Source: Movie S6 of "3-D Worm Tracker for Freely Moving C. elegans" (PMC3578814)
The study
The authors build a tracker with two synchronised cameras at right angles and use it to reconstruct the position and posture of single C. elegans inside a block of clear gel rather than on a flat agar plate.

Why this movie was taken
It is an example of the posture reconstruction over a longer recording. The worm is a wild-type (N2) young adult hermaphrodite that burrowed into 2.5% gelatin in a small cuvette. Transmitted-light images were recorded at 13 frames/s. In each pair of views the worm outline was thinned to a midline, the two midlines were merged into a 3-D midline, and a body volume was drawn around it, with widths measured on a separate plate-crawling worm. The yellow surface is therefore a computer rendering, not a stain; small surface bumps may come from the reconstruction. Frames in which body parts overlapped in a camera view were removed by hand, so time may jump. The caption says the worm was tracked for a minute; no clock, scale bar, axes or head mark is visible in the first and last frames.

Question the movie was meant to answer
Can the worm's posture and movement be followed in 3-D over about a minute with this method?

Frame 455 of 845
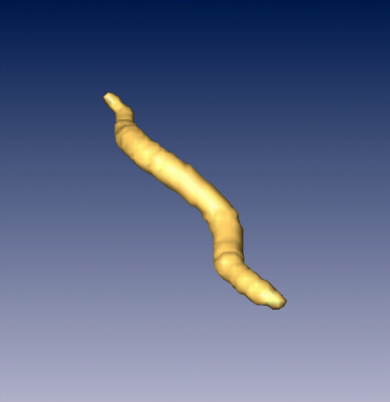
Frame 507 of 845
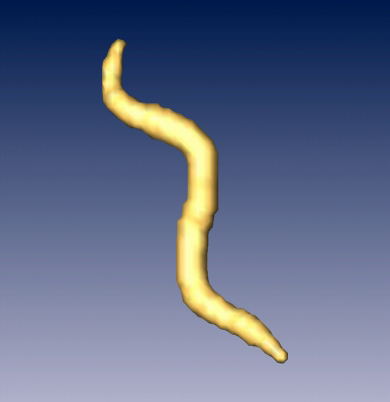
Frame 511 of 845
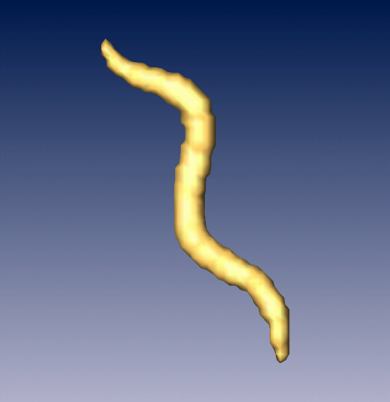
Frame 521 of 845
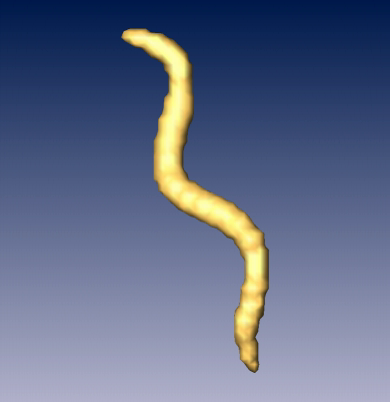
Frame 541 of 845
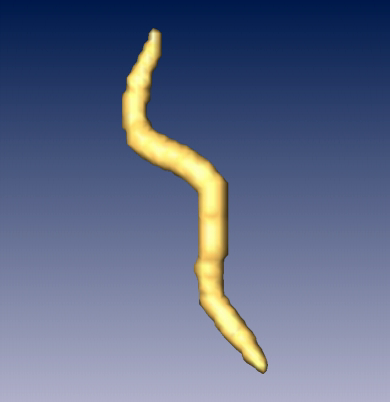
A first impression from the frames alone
The bending plane may turn at the presumed head first and be relayed rearward, so the body is briefly twisted. Seen: in frame 386 the lower half is already almost straight while the upper half still bends sideways, and by frame 410 nearly the whole body looks straight. The same order recurs: in frame 607 the lower part is shallow while the upper body keeps a strong slanted bend, and by frames 627-652 the flattening has reached most of the body. A rigid whole-body roll would flatten all bends together. Known: behind the head and neck, C. elegans body muscle is driven mainly for dorsoventral bending, so following a head that bends in a new plane should require each body segment to rotate about the long axis in turn. Inference: the animal reorients in 3-D by a head-led torsional wave carried with the undulation. A simple fall in head-swing amplitude passed rearward would look similar in one view.

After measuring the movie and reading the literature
Worm's bending plane can turn leading-end first
In one worm filmed by two cameras, the plane of bending changed first at the front and then step by step toward the rear; the single view in this movie fits the same order in three of five changes, but cannot show the plane or any twisting of the tissue.

A worm on a plate bends in one plane; in gel it can change that plane. The first reader proposed that the change starts at the head and is handed backward, twisting the body.

Three needed tests could not be run: plane angle in S6 itself, head identity in S6, and tissue twist. One view holds none of these.

What is seen in S6 is partly as described. Nearly all bends travel from the lower to the upper end. Side-to-side bending changes lower-end-first in 3 of 5 transitions. The second listed episode is perfectly ordered, frames 605 to 631. The first is not ordered over the whole body (rank correlation 0.24), although its envelope delay, 18 frames, points the same way. Depth shading, a tip facing the viewer and a shorter projection suggest bending into depth rather than only a fade, but shading saturates and its onset times are untidy.

The 3-D test comes from one turn in one other movie, S1, using its two raw camera views. The plane turns by roughly 80 degrees, from frame 354 near the front to 381 near the rear. At frame 370 the front is in the new plane and the rear in the old. The slope, 28-43 frames per body length, lies outside a simulated rigid roll (-7 to 7), and total curvature is kept. Two things limit this. The switch is mostly faster than the bend wave, about 48 frames per body length. And a bend keeps its plane only loosely: 23.6 degrees of change on average, against 28.0 between bends at one time. The switch test alone would not exclude a fade.

S4 fits in one view: bending rises first near the lower end, marked as head in Figure 4A. S3 frames 106-157 hardly turn. S5 was not measured.

So a front-first plane change, passed rearward, is shown for one S1 turn and is the likeliest reading of S6. Its cause is untested. Dorsoventral body muscle would imply roll, but a body following the tunnel opened by its front would draw the same midline.

The geometry is already in the source paper: Figure 4A describes the anterior bend leaving the plane first, and Figures 5C and S2D plot bending directions propagating rearward. The 2015 follow-up gives the head-led reasoning. What is left is timing detail, and whether tissue rolls, which a vulva or one-sided marker would decide. I score it low.

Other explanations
(a) Weaker head swings passed backward, plane unchanged. For: gives the same order in one view; lateral bending in S6 frames 640-680 looks shallow. Against in S6: shading, tip facing the viewer, shortening, all qualitative. Against in S1: curvature kept. The switch-time test alone cannot exclude it: a simulated fade gave slopes from -45 to 96. Likelihood for S6: 0.15.
(b) Rigid roll of the whole body. Against: S1 slope lies outside the rigid-roll control, and S6 transitions take 24-28 frames in 3 of 5 cases. Episode 1 (12 frames, unordered) and the 190-260 rise (8 frames) do not argue against it. Likelihood for S6: 0.05.
(c) Reconstruction, removed frames or whole-axis tilt. For: matching by height loses or merges body points (Figure S1C); frames were cut by hand; the axis tilts in frames 400-460. Against: cuts shift all sections together, and S1 raw images show a relay. My S1 midline also matches by height, so it shares part of this weakness. Likelihood as main cause in S6: 0.05; likely affects episode 1.
(d) Passive following of the tunnel cut by the front. Compatible with every result; it explains the relay rather than competing with it, and cannot be separated from active torsion here. Likelihood that it contributes: about 0.7 (judgement).

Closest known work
PMC3578814 (source, opened): nearest. Same: anterior-first plane change (Figure 4A) and bending direction propagating rearward (Figures 5C, S2D). Left as new: only the section-by-section switch timing in S1 and the lateral-amplitude timing in S6.
PMC4424945 (passages read): says the head moves in all directions and the rest only dorsoventrally, and hypothesises a head-muscle role in 3-D locomotion; measures non-planar deviation. Same reasoning, no relay timing in the passages read.
PMC6040744 (passages read): oscillation plane in swimming reorients about 8.5 times slower than the undulation. No head-to-tail timing in the passages read.
PMC3391229 (abstract only): planar curvature made in the head and propagated backward.
Bilbao et al. on roll manoeuvres: recalled, searched for twice, not found; a lead only.

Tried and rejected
Depth tilt from shading: saturated, calibrated length still varies 6%, sign unknown, tilt delays inconsistent, onsets not ordered; qualitative use only. Bend-by-bend amplitude (r 0.45) and departure/arrival test (0.71 against 0.69) did not discriminate. Curvature delays near 0 or negative in some windows conflict with the upward wave in the kymograph and are probably period aliasing. First stereo script gave no output; rewritten. First S3 same-bend test used the wrong sign of delay and gave the opposite result; redone, still with the delay (-31) near the search limit. A check's switch angles were chosen after seeing; varied in a check with the same order. S1 frames before 326 omitted (overlap or not steadily descending).

